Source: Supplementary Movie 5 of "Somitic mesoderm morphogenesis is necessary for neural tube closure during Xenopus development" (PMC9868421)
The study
The authors inject a morpholino against Wee2, a cell cycle regulator expressed in the paraxial mesoderm, into the somitic mesoderm of Xenopus laevis embryos, and study how this tissue and the overlying neural plate shape each other during neurulation.

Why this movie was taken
It follows how individual neural plate cells are arranged relative to one another where the mesoderm beneath is Wee2 morphant. Two examples from live neurula embryos are shown side by side, both over morphant mesoderm; there is no control panel. Confocal imaging, displayed as inverted grey (dark is bright signal). Cell outlines are visible; the fluorescent marker is not stated for this movie (the study uses membrane-GFP and the F-actin marker Utrophin-GFP). Four cells per panel carry coloured dots (peach, green, red, cyan) added for tracking. Frames are 5 min apart, 11 frames, so about 50 min. Scale and orientation are not given.

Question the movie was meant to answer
Do the contacts among the marked cells change over time, and if so, how?

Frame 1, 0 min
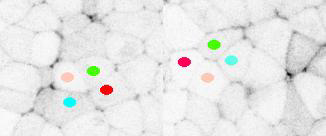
The neural plate is an epithelial sheet that narrows, lengthens and folds into the neural tube while the paraxial mesoderm beneath it undergoes its own morphogenesis. From other work, neural plate cells remodel the sheet in two main ways. Actomyosin shrinks their apical surfaces, and planar-polarised contractility lets neighbours swap: mediolaterally aligned junctions collapse to a vertex, and new ones grow along the anteroposterior axis (PMC6115189). Productive narrowing needs those exchanges to be oriented and to resolve. Here the mesoderm below is Wee2 morphant, so the test is whether the overlying cells, probably lacking normal mechanical support, still exchange neighbours and complete the exchange. Without a control panel, the movie can show behaviour but not how it differs from normal.

At the start, both quartets are compact clusters in a continuous sheet of polygonal cells with varied apical areas. In the right embryo, green and peach share a short contact that holds red and cyan apart; its two end vertices are distinct, about a quarter as far apart as the green and peach markers. In the left embryo, peach borders green and cyan, red borders green and cyan, and green probably reaches cyan through a very short central contact, close to a four-cell vertex. Signal concentrates where several cells meet, strongest around a darker, angular unmarked cell, consistent with cortical enrichment at tension-bearing vertices, though an unstated marker cannot establish tension.

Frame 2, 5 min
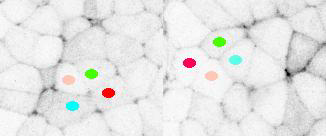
The neighbour arrangement holds over these 5 min: neither quartet completes an exchange. In the right embryo, the four cells move together with the surrounding sheet and keep nearly the same spacing. Green, cyan, peach and red still converge on a very small central contact, so this junction has neither clearly collapsed nor lengthened. In the left embryo, peach still borders green and cyan, and green still borders red. Green's marker sits a little closer to peach, but hand-placed dots make so small a shift weak evidence of junction shortening. Green's lower edge seems to reach toward cyan between peach and red, though the faint outlines leave that contact uncertain.

Nearby, the cortical signal where several unmarked cells meet spreads from a compact spot into a small mesh, and adjoining borders sharpen. This could be cortical remodelling around a small apex, but a slight focus change would look similar. Exchanges probably take longer than one interval, so persistence here does not yet indicate a failed one.

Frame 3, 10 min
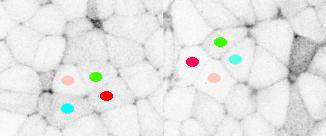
Both quartets are now shortening the contact they started with. In the right embryo, the green–peach contact has lost about a quarter of its initial length while its orientation holds, and its two end vertices remain distinct with signal gathering at the cyan end. Green and peach separate slightly and red and cyan draw closer, as expected when a junction shrinks ahead of an exchange. In the left embryo, the central signal becomes stronger and more compact where green, peach, cyan and red converge, so the probable green–cyan contact has nearly collapsed to a four-cell vertex. Shrinkage at this pace fits progressive junction contraction, though nothing here reports myosin.

The dark unmarked cell of the right embryo changes most. Its signal goes from mainly outlining the borders to a grainy pattern across the cell face, its visible area falls by roughly a quarter, and the intense spot at its lower vertex loosens into a small loop. Signal across the face together with a smaller face suggests a medial-apical contraction, if the marker reports F-actin or concentrates with the contracting cortex. In the left embryo, signal instead intensifies at the small dark cell beside peach and cyan, so such pulses are probably asynchronous.

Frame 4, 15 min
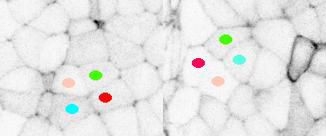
In the right quartet the green–peach contact collapses. Its two end vertices merge into one focus at which green, red, peach and cyan all meet, and green's lower end tapers to that point. About 15 min have taken this junction from a short contact to a four-cell vertex, the midpoint of an exchange; no red–cyan contact is visible yet. Green and peach separate further as red and cyan draw closer, in the same direction.

The left quartet appears to be one step ahead. Its central focus stretches obliquely, with one end on the green–red border and the other where peach, cyan and red meet, so peach and red now probably share a short contact and green is separated from cyan.

The dark unmarked cell in the right embryo loses its grainy face and gains a sharp peripheral ring, strongest at its vertices. If the marker reports actin, a medial network may have dispersed as the junctional cortex strengthened. Supplementary Movie 4 shows this same embryo every 30 s, and there the face clears and the ring forms over several minutes while neighbouring outlines hardly change, which argues against a simple jump in focus. In the left embryo, the signal beside peach and cyan fades, consistent with a transient pulse.

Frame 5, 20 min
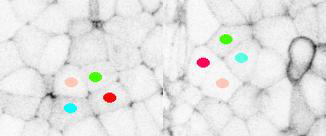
The left quartet has now exchanged neighbours. Two separate, strongly labelled vertices sit at the ends of a short contact between peach and red: the upper one joins the green–red border and the lower one joins the peach–cyan and cyan–red borders. Green and cyan no longer meet. Strong signal at both ends of so young a contact suggests that the cortex there is still enriched as the junction starts to grow, although the marker does not report tension.

The right quartet stays at the halfway point. Green, red, peach and cyan still converge on a single strong vertex, although red advances toward cyan and green and peach remain well apart. Red and peach shift together, so sliding of that side of the sheet may load the vertex without yet opening it.

Signal beside peach and cyan in the left embryo intensifies again, supporting repeated cortical pulses.

The dark unmarked cell changes from angular to a smooth, waisted outline with a continuous cortical ring, and its visible area increases slightly. That recovery makes continued apical constriction less likely. Early cytokinesis could give a waist, but no partition is visible, and a cell rounding up between neighbours would look similar.

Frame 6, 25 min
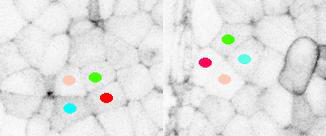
The right exchange remains stalled at its four-cell vertex. Green, red, peach and cyan still meet at one focus, as they have for about 10 min, and neither the old green–peach contact nor a red–cyan contact is visible. Peach's marker moves back toward green, but the junction itself does not reverse. Such pauses are known elsewhere: vertices shared by four or more cells can persist for 15–40 min in Drosophila axis elongation (PMC11500814). A new contact grows only when the pull separating its vertices exceeds the tension holding them together, so a pause alone does not implicate the morphant mesoderm.

The left quartet keeps its new peach–red contact, with both end vertices still distinct and about as far apart as at 20 min. It is therefore more than a one-frame fluctuation.

The dark unmarked cell expands abruptly, its visible area growing by about four-fifths. Its waist opens to a shallow dent and the ring thins on the expanding side, arguing against progressing cytokinesis and sustained constriction. Cortical relaxation after constriction, or swelling during mitotic rounding, could explain this, though an optical section deeper in a cell with a narrow apex would also look larger.

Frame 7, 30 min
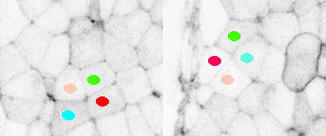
The right quartet passes its four-cell vertex and opens a new contact. Below green, the single focus becomes a short stem separating an upper vertex, shared by green, red and cyan, from a lower one shared by red, peach and cyan, so red and cyan now touch. The stem lies steeply across the direction of the lost green–peach contact, the turn expected of a neighbour exchange, and is already about 60% of that contact's starting length. Red moves strongly toward cyan while cyan lags behind the sheet, so the surrounding tissue may help pull the vertices apart. The stall lasted roughly 10–15 min but did not prevent resolution over morphant mesoderm.

Beside the quartet, a strip of narrow cells carries strong strands and foci and runs parallel to the new contact. These are probably constricted apices near a fold, which they resemble in the study's other movies. The featureless zone beyond the strip has entered the field, perhaps because that tissue curves out of plane.

The left quartet keeps its peach–red contact, and the markers of peach and red draw closer as green and cyan part.

The large unmarked cell keeps its expanded area, with a smoother outline and no partition. Sustained expansion makes a brief relaxation pulse less likely, while mitotic swelling or a deeper optical section remains possible.

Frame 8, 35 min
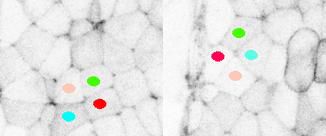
The right quartet holds its new red–cyan contact. Two stacked vertices, one below green and one above peach, now mark its ends, and their spacing is little changed. The exchange has therefore persisted beyond one interval, but the junction is not growing quickly. All four cells move with the sheet, and peach shifts away from red toward cyan, so the cluster is shearing more than extending along the new contact. If junction growth needs a sustained pull along its axis, this shear would not supply much.

In the left quartet, the peach–red contact also persists, with a distinct vertex at each end, and peach's lower border is sharply labelled where it meets cyan. Green and cyan remain well separated, so both embryos now hold the exchanged arrangement.

The large unmarked cell elongates and narrows without gaining area, keeping its continuous ring, with diffuse signal across its middle. Elongation after expansion fits mitosis approaching division better than a brief relaxation pulse, although stretching by neighbours is possible and no furrow or partition is visible.

The strip of narrow cells beside the right quartet keeps its strands and foci and travels with the quartet, so it is a stable structure of the sheet.

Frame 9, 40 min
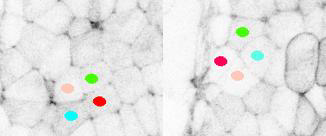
Both exchanged arrangements hold. In the right embryo, the red–cyan contact survives, and its end vertices are at least as far apart as before, even though the red and cyan markers move apart. The cells are therefore widening around a persistent junction, not running the exchange backward. Red shifts toward peach and cyan drifts away with the sheet, suggesting that tissue strain is spreading these cells.

In the left embryo, the peach–red contact is now easy to see. Its two vertices lie farther apart than when it first opened, so this junction is lengthening, but slowly.

Beside the right quartet, the strip of narrow cells gathers into an angular focus with strands, one reaching obliquely toward the red–peach side, and its signal near red roughly doubles. Contraction of narrow apices would do this and could pull on the adjoining cells, though focus could contribute. In the left embryo, signal rises again at the small apex beside peach and cyan, another probable pulse.

The large unmarked cell stops elongating and shows no furrow, weakening the 35 min suggestion of approaching division. The neighbour below it gains a sharper cortical outline, so local cortical change or a focal shift now extends beyond one cell.

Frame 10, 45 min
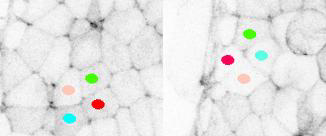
The right quartet keeps its red–cyan contact, now strongly labelled from the vertex below green to the vertex above peach. Red and cyan close up again, roughly recovering the marker distance lost at 40 min, while green and peach stay well apart. Red travels with the sheet and cyan lags slightly, so their approach probably reflects tissue strain as much as local junction remodelling. The contact itself has hardly lengthened since it opened, so the topology has changed ahead of any large change in cell packing.

In the left quartet, the peach–red contact persists with a compact vertex at each end. Peach and red draw closer while green and cyan separate further, so the four cells are relaxing into the exchanged arrangement. Signal beside peach and cyan shrinks to small foci, as after earlier pulses.

The large unmarked cell loses its elongated outline. A rounded cell with patchy cortical signal now occupies its upper end, and a pale surface with faint borders fills most of its lower half. The cell may have rounded up and retracted while a neighbour spread. Division is possible, but no furrow was seen and the two surfaces differ greatly in signal; a change of optical section also makes identity uncertain.

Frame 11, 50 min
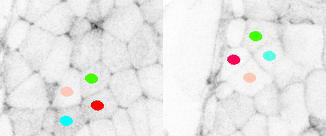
Both quartets end in the exchanged arrangement. In the right embryo, red and cyan still meet along a short, steep contact below green. It continues into an oblique border between peach and cyan, where the faint red–peach border joins. Green and peach move slightly back toward each other, but the old contact does not re-form. The new junction remains not much more than half the length of the one it replaced, about 20 min after opening. Growth is therefore slow, perhaps because tissue strain and junctional tension are poorly aligned; without a control, morphant mesoderm cannot be blamed.

In the left embryo, the two vertices of the peach–red contact are as far apart as at any time, and cyan moves away from green. This contact has lasted since at least 20 min and has lengthened by roughly a third, so the exchange is complete and stable on this time scale.

The rounded unmarked cell disappears. A pale, angular surface fills its place, with a curled cortical strip along its upper edge. The cell may have left this plane by shrinking its apex, ingressing or being extruded, as neighbours spread. Because nearby cortices also fade, a focus shift is equally plausible, and division remains unsupported.

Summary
Neural plate cells exchange neighbours by collapsing one junction and growing another across it; in normal Xenopus neural plates the mediolateral junctions shrink and new ones grow along the anteroposterior axis (PMC6115189). Here both quartets complete such a swap above Wee2-morphant mesoderm.

In the right embryo, the green–peach contact shortens steadily and collapses by 15 min. All four cells then meet at one vertex until 25 min. By 30 min a red–cyan contact has opened steeply across the old direction, and it persists to 50 min with little growth. Over the movie, red–cyan marker spacing falls by about a quarter and green–peach spacing rises by about a quarter. In the left embryo, a very short green–cyan contact probably collapses by 10 min; a peach–red contact opens around 15 min, is clear by 20, and lengthens by roughly a third by the end.

Elsewhere, cortical signal rises and falls at small apices, and one strongly labelled cell shrinks, gains a cortical ring, expands at 25 min, then disappears from view by 50. The right quartet drifts together with a strip of narrow, strongly labelled cells, so tissue strain may assist local remodelling.

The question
Answered for the contacts: they change in both embryos. On the right, green–peach gives way to red–cyan, passing through a four-cell vertex that lasts about 10–15 min. On the left, peach–red replaces a probable green–cyan contact with little pause. The left starting contact is the least certain step because it is so short; the final contacts are clear from their paired vertices. Both new contacts run steeply across the old ones, and on the right the new one runs parallel to the strip of narrow cells, so the exchanges look oriented, as the authors' description of polarised exchanges says. Long-lived four-cell vertices also occur in other tissues (PMC11500814). Neither new contact grows far. Without a control panel, the movie cannot show whether Wee2-morphant mesoderm slows these exchanges or makes them rarer, and two chosen quartets say nothing about how often they happen.

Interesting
1. The strongly labelled right-hand cell loses roughly a quarter of its area as signal fills its face at 10 min, forms a ring by 15, expands by about four-fifths at 25 and is lost from this plane by 50. It could be rounding for mitosis, ingressing or being extruded. Supplementary Movie 4, which shows the same embryo at 30 s intervals, makes the early ring formation gradual and therefore probably real; the late loss could still include a focus shift. Z-stacks with histone and membrane markers would distinguish these.

2. In the left embryo, signal beside peach and cyan repeatedly rises (20–25, 40 min) and fades (15, 50 min), while a focus higher in the sheet persists throughout. Apices may differ in pulsing or sustained contractility. Confidence is moderate for the fluctuation and low for contractility; faster imaging of myosin and actin, with laser ablation, would test it.

3. A featureless zone bordered by the strip of narrow cells enters the right field by 30 min and widens. The strip travels with the quartet, comes closer to red, and its signal roughly doubles near red at 40 min. The tissue may be bending out of plane at constricting apices, and its strain could help open the red–cyan contact. Confidence is low; volumetric imaging and strain mapping, compared with controls, would test this.

